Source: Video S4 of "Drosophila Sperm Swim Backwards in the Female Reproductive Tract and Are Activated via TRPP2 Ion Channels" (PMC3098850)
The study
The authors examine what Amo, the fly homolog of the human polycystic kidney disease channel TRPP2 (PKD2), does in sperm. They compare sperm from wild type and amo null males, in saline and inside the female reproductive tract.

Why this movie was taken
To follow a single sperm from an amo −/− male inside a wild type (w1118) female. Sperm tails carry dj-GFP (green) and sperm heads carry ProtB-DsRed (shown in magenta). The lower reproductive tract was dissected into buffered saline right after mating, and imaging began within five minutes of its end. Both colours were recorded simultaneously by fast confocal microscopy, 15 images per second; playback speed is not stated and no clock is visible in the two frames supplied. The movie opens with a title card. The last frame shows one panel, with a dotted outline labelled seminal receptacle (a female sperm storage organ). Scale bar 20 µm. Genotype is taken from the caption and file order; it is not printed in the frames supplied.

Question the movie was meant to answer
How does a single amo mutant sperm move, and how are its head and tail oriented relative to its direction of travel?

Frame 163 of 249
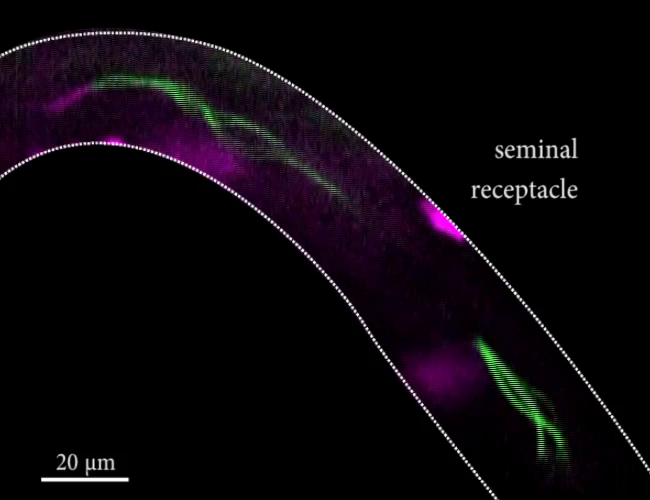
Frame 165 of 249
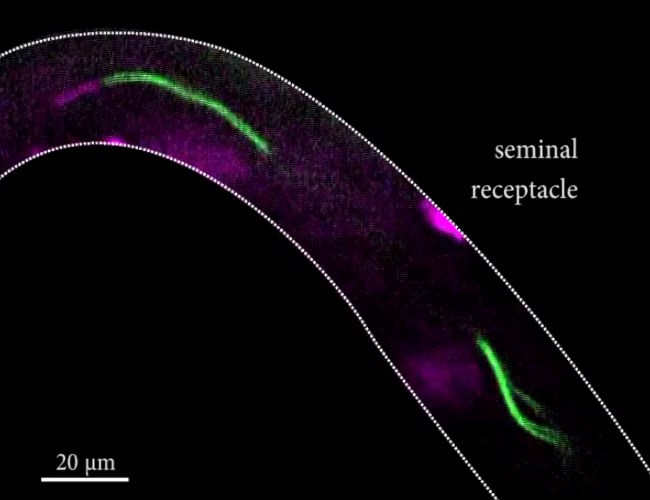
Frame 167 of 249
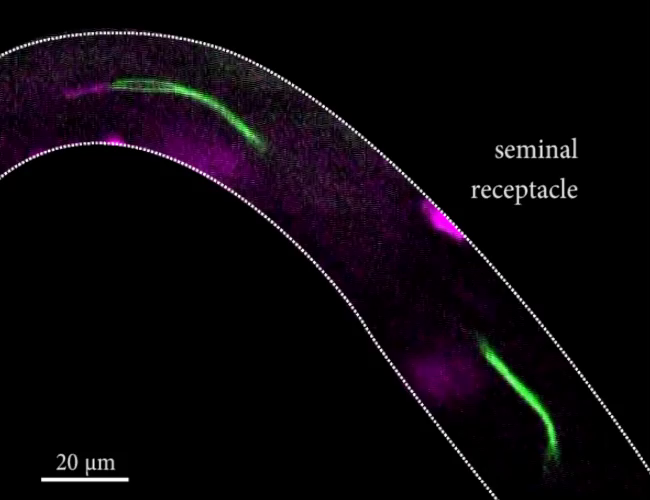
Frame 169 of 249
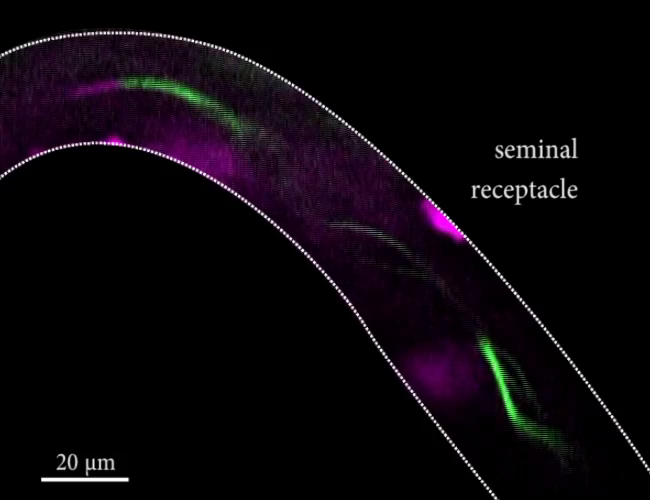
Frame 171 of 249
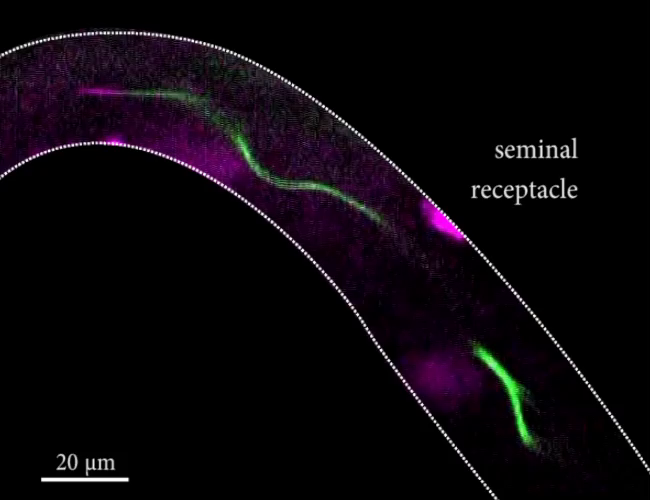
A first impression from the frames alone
The amo null sperm travels tail first under its own power inside the storage organ. Seen: the ProtB-DsRed head advances roughly 124 µm toward its own dj-GFP tail while the tissue patches stay fixed and the tail keeps bending. Known: earlier work reports that sperm from amo males largely fail to reach storage. Inference: Amo is not strictly needed for tail-leading orientation, basic thrust or occupancy of the duct in this cell. The storage defect may lie in the probability of entry, retention or beat activation. One cell cannot show which.

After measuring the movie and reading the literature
Mutant fly sperm moves tail first in receptacle
One fly sperm lacking the Amo channel travels tail first through the female storage tube, just as the paper itself reports for most mutant sperm, although the clip alone cannot prove that its own beating drives it.

What could not be tested comes first. Nothing visible drifts in the fluid, so flow cannot be ruled out. The published beat, about 9 Hz, is too fast for 15 images per second, so the direction of the tail waves is unreadable. The genotype comes from the title card. The movie does not mark which end opens to the uterus, so entry and exit look alike.

What is seen is one sperm in one female. I tracked its DsRed head from frame 163 to 242. It covered 117-124 um depending on smoothing, while three tissue patches did not move. The nearby tail lay ahead of the head in 75 of 75 scorable frames; 7 more were too dim. Allowing for slowed, blended playback, speed was 27-29 um/s, falling along the way. The single wild type sperm in Video S3 also led with its tail, in 54 of 54 frames.

'Under its own power' is an inference. The tail bends and the tissue is still. A correlation test found no pattern moving with the head in the duct behind it, though it found the head itself. With no tracer that is weak support. Against the reading, the speed falls steadily and lies above the published amo null mean of about 20 um/s, though within its spread. The wild type sperm was no clean contrast: it ranged from about 15 to 60 um/s.

The paper already reports the finding. It cites this video, says amo mutant sperm swim backward in uterus and seminal receptacle, counts 9 forward among 143, and concludes that direction does not explain the storage defect. It points instead to a beat that fails to speed up, slower swimming in the uterus and failure to gather near the storage organs. The general claim therefore rests on the paper's count and not on this cell. The suggestion of entry or retention failure is untested here.

One loose end remains. The Video S2 legend and Figures 1D, S1C and 4E show the amo null receptacle without sperm, while Video S4 shows one. Video S2's receptacle is a single frozen image, so it cannot exclude occasional entrants. The simplest reading is that 'do not reach' means 'very rarely reach'. Among papers opened, later KPC work repeats the empty receptacle, and the passages read do not address single-sperm direction. I score this as clearly seen and already published.

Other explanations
1. Flow or duct squeezing carries the sperm. For: no flow tracer; speed falls smoothly; speed is above the published amo null mean. Against: patches do not move, tail bends throughout, no co-moving background pattern behind the head (weak because nothing visible is there to carry). About 0.15. 2. Mislabelled genotype. For: S2 (one still), Figures 1D, S1C and 4E show no amo null sperm in the receptacle; speed is nearer the middle of the two genotypes. Against: the title card says amo-/- and the text says amo null sperm were seen swimming backward there. About 0.04. 3. Tissue drift or display artefact. Zero drift, and frame blending cannot make 117-124 um of steady travel. About 0.01. 4. The green fragment at lower right is another sperm's tail. For: it sits at 135-160 um from the first frame and the gap is mostly dark. Against: the gap fills at times (frames 169-171, 199-200), and the fragment vanishes as the head arrives. About 0.1; orientation was scored from the tail next to the head, so it would stand.

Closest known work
Nearest: PMC3098850 (source, opened and read): same result, same movie, same inference, with 143 sperm; nothing is left as new except that the one movie sperm was tracked for path and speed. PMC7802972 (opened, matched passages only): KPC1/KPC2 mutants lose Amo from the tail tip and leave receptacles empty; no passage on direction of single sperm came back. PMC10786823 (opened, matched passages only; abstract): WDY mutant sperm beat at about half speed, do not propel themselves in the tract and fail to enter storage; different gene, and a contrast with the travelling sperm here. Watnick 2003 and Gao 2003 (cited in those papers) were not opened.

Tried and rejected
Flow test by cross-correlating the emptied duct behind the head: no co-moving pattern, positive control worked on the head, but no tracer, so not decisive. Beat frequency and wave direction: not readable (blended frames, sampling limit). Genotype speed comparison with S3: wild type 31-39 um/s overall but 13-17 rising to 48-60 um/s by thirds, which overlaps S4 and starts slower; scale taken as 5 px/um from a bar read as about 99 px. One cell each, so no difference is claimed. Tissue drift: rejected. S2 as an absence control: weak, because the receptacle view is one repeated still, mean green 15 against 166 in the uterus.

